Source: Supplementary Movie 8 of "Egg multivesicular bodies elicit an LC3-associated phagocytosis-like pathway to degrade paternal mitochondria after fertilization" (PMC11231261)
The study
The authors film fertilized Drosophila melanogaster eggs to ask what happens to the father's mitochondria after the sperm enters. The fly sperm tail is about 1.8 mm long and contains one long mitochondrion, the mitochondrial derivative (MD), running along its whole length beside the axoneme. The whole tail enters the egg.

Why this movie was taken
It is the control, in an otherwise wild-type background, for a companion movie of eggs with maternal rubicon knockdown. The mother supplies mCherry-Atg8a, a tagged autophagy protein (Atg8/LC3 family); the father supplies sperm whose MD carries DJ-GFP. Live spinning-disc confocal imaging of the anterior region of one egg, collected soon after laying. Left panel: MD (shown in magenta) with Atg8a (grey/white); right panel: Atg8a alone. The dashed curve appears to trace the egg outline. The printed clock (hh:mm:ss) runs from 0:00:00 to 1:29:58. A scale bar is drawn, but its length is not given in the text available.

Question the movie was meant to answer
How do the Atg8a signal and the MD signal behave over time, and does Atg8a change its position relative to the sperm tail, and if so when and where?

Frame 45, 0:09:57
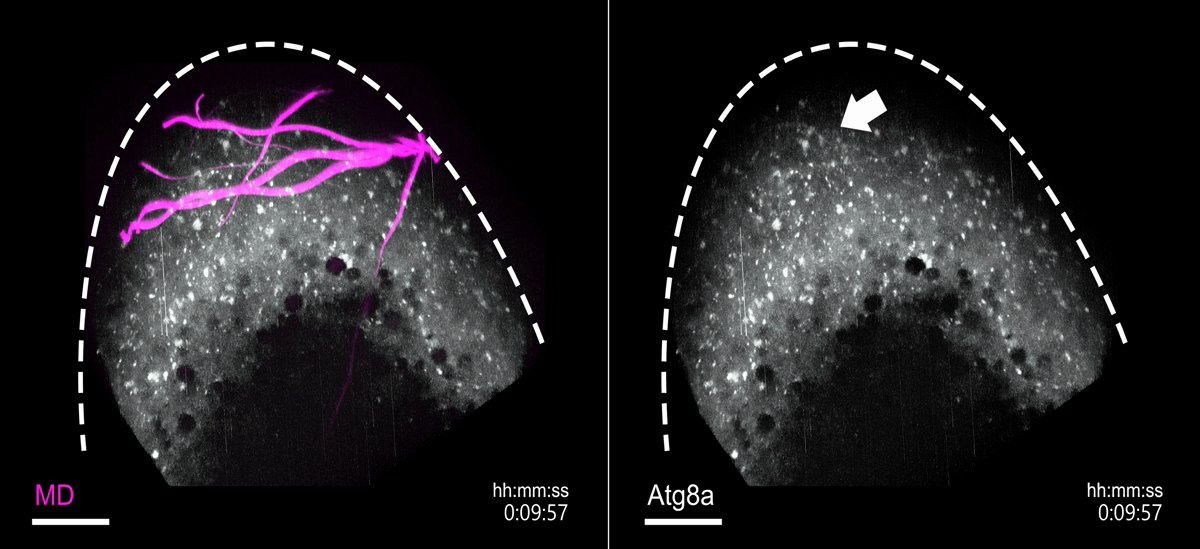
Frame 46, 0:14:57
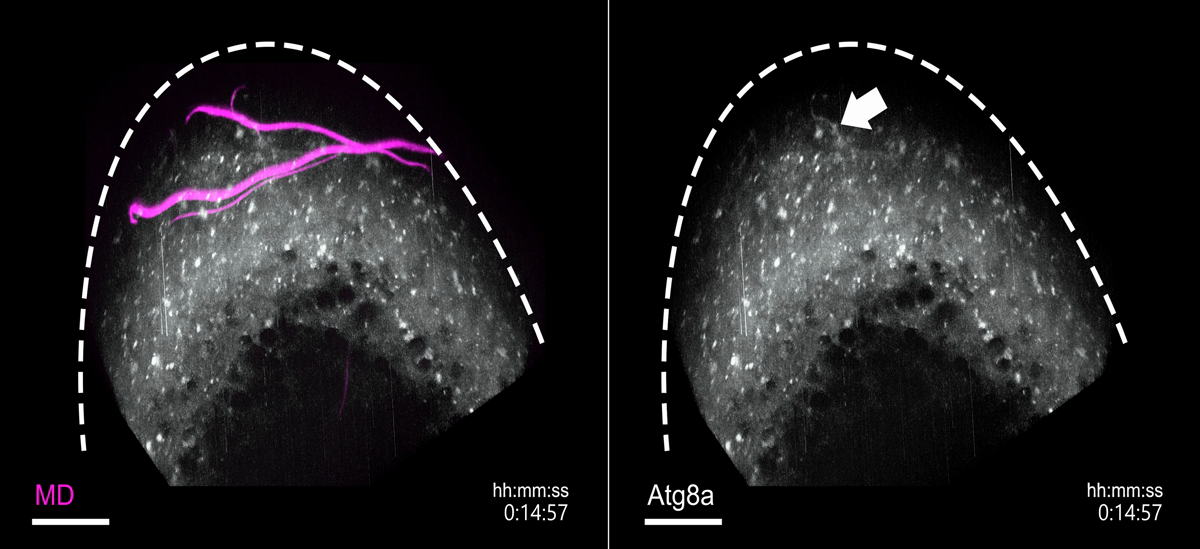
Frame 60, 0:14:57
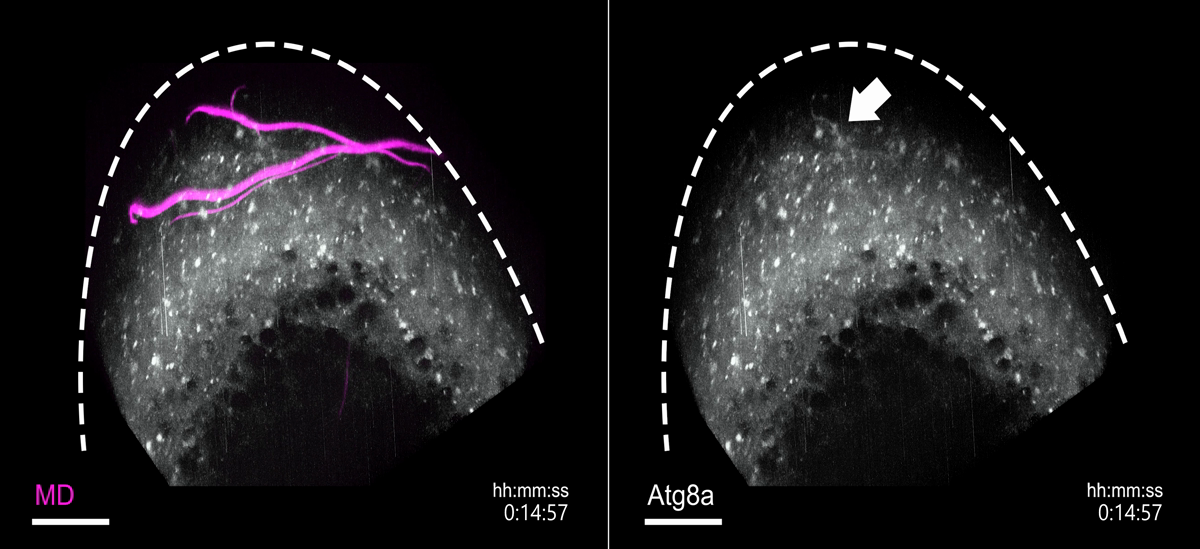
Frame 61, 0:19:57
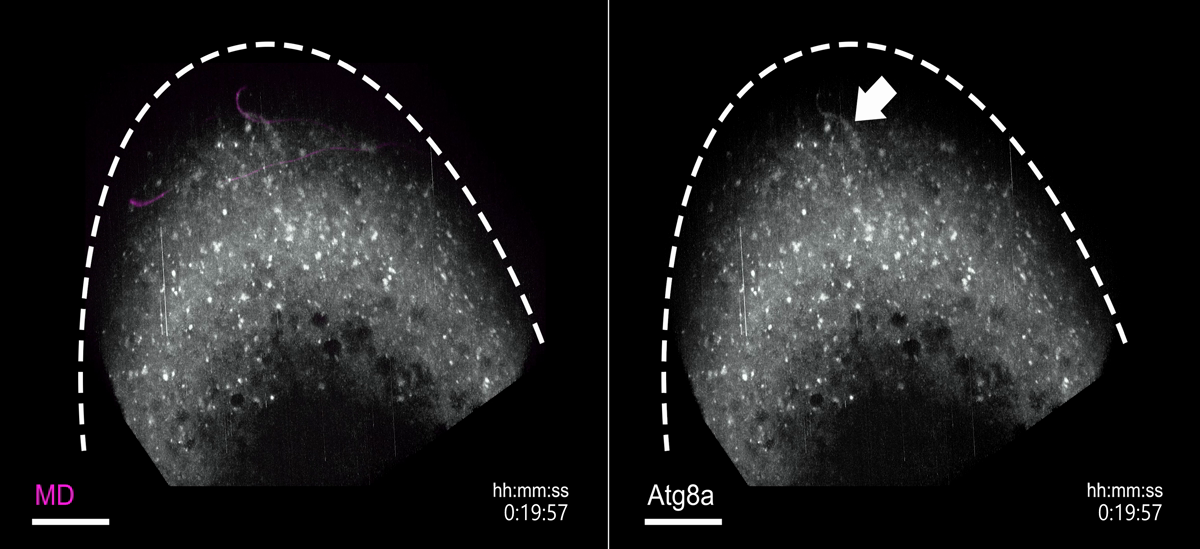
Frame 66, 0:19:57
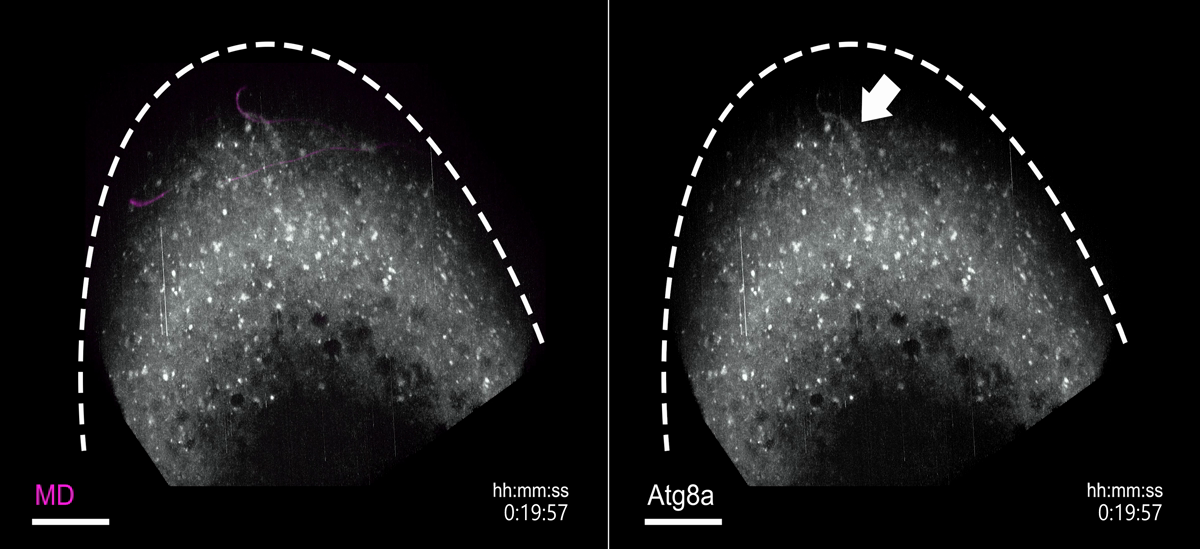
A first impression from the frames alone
Strands without a visible Atg8a line lose DJ-GFP at least as fast as the Atg8a-marked hook. Seen: at 0:14:57 Atg8a draws a line on the hook and its base, while the much brighter upper and lower strands show none. At 0:19:57 those unmarked strands are thin, faint remnants on nearly the same courses, whereas the hook has dimmed only about twofold. Inference: visible Atg8a may not be the rate-limiting step for loss of mitochondrial signal. Other maternal membranes or proteases, or acidification, may act first, and Atg8a may even mark slower-processed lengths. A change of depth and display saturation of the thick strands remain alternatives.

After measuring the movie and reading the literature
Sperm mitochondrion fades unevenly; Atg8a link untested
In one fly egg, four of four measured stretches of the father's mitochondrion lost 8- to 41-fold of their glow in one five-minute gap while a short hook marked by the protein Atg8a lost about twofold, but only one of the four could be shown to lack Atg8a, and the hook was already partly faded.

The tests that would settle this finding cannot be run on the published movie: there are no depth stacks, no marker for the rest of the tail, and only one image every five minutes, repeated to fill the file. A comparison at equal stage is also missing, because the hook had begun to fade before the interval in question. What follows is one egg and five tail segments.

The unequal fading is real. Between 14:57 and 19:57, four of four thick segments lost 8- to 41-fold of their DJ-GFP, against 2.2-fold for the hook. The remnants are sharp and lie near the old courses. Movement in depth is still possible, since the dark yolk zone changes shape in the same interval.

The claim that the fading strands lack Atg8a is much weaker. Only one of the four, the segment right of the junction, is clean at both images (-0.2 +- 1.0 and -0.9 +- 1.4). The upper right segment has a possible faint line (z about 3 at 9:57 and 19:57), the lower left is equivocal, and the lower middle is hidden by bright cytoplasm. Two thinning strands at 9:57 also gave positive values (z 2.3 and 2.0). The line test detects the hook only weakly at 14:57 (z 1.4), though the eye sees it, and clearly from 19:57. GFP bleed-through does not explain the hook's line.

The simplest reading is that lengths of tail enter degradation at different times. The hook fell from 865 to 303 before the interval and by roughly two-fold steps afterwards; a second trace gave less even steps. The thick strands had not begun to fall, then crossed their steep phase between images. A hook-like Atg8a line lasts about 20 minutes, which speaks against a coat too brief to see; a dim one could be missed. Nothing here separates Atg8a from stage, so the suggestion that Atg8a marks slow lengths is untested.

Movie 9, the rubicon knockdown, is the only other movie with both labels. It does not repeat a clean absence: its top strand fades threefold before the bright Atg8a patch but carries a weak line throughout.

The source paper already reports Atg8a-negative and Atg8a-positive lengths in one egg, late Atg8a after Rubicon, and normal kinetics after atg8a knockdown alone. Supplementary Fig. 7a, made from this movie, skips 15 minutes. What remains is a modest mismatch: the text says most segments recruit Atg8a within 10-20 minutes, and a clear line is hard to see on most of them here. GFP is also quenched by acid, as noted for fly glia, so loss of glow need not be loss of mitochondrion.

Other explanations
(1) GFP loss in Rubicon-positive sheaths before, or with little, Atg8a, including acid quenching of GFP (0.15). For: junction right (1 of 4 segments); Rubicon sheaths precede Atg8a by 6-12 min and single atg8a knockdown does not slow elimination. Against: possible faint lines on other segments, a weak line in Movie 9, and slower elimination in the double atg8a+atg8b knockdown.

(2) Strands moved in depth or slid along the coil (0.2). For: the dark yolk zone shrinks between frames 46 and 61; no axoneme marker. Against: remnants are sharp and about 5-15 px from the old courses; Atg8a panel mean steady, 97.6 to 100.8.

(3) Display scaling or anything else (0.05). Saturation alone would hide loss, not create it; bleaching should not give 30x beside 2x in one image.

(4) GFP bleed-through as the hook's Atg8a line: rejected, since upper left is brighter (207) and reads 1.3 +- 2.8.

(5) Atg8a marks slower-processed lengths: not supported; n is one hook and stage is confounded. One weak hint for it: in Movie 9 the right strand does not fade (404 to 476, 30-50 min) and has an Atg8a excess of 3.0-6.5, mostly within the null range.

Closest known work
PMC11231261 (opened; the source and the nearest paper): Atg8a-negative and Atg8a-positive lengths in one egg, Atg8a late, atg8a alone not needed for normal kinetics. What is left as new is small: a per-segment measurement in one egg in which 4 of 4 segments faded faster than the hook and 1 of 4 was cleanly without a line, at odds with the impression that most segments visibly recruit Atg8a in this movie.

PMC10227080 (opened): LC3-associated phagocytosis of axon debris in fly glia; notes GFP is quickly quenched in acidic lysosomes, so still-glowing Atg8a-marked debris is an intermediate. Same logic, different tissue and cargo.

PMC10874384 (abstract only): stepwise adaptor localization on paternal mitochondria in C. elegans. PMC9512794 (abstract only): phagosome degradation kinetics. Reference 42 of the source, its earlier Drosophila study, was not found by search and not read.

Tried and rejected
Atg8a profiles with a 583 px offset discarded after block-wise registration gave 579 px for image content. GFP bleed-through rejected. General brightness change not supported by the Atg8a panel mean. Frames 46-90 as a continuous series rejected (three images). Atg8a negatives on lower middle and side strand discarded as uninformative on bright background. Movie 9 as a clean repeat rejected because of its weak line.

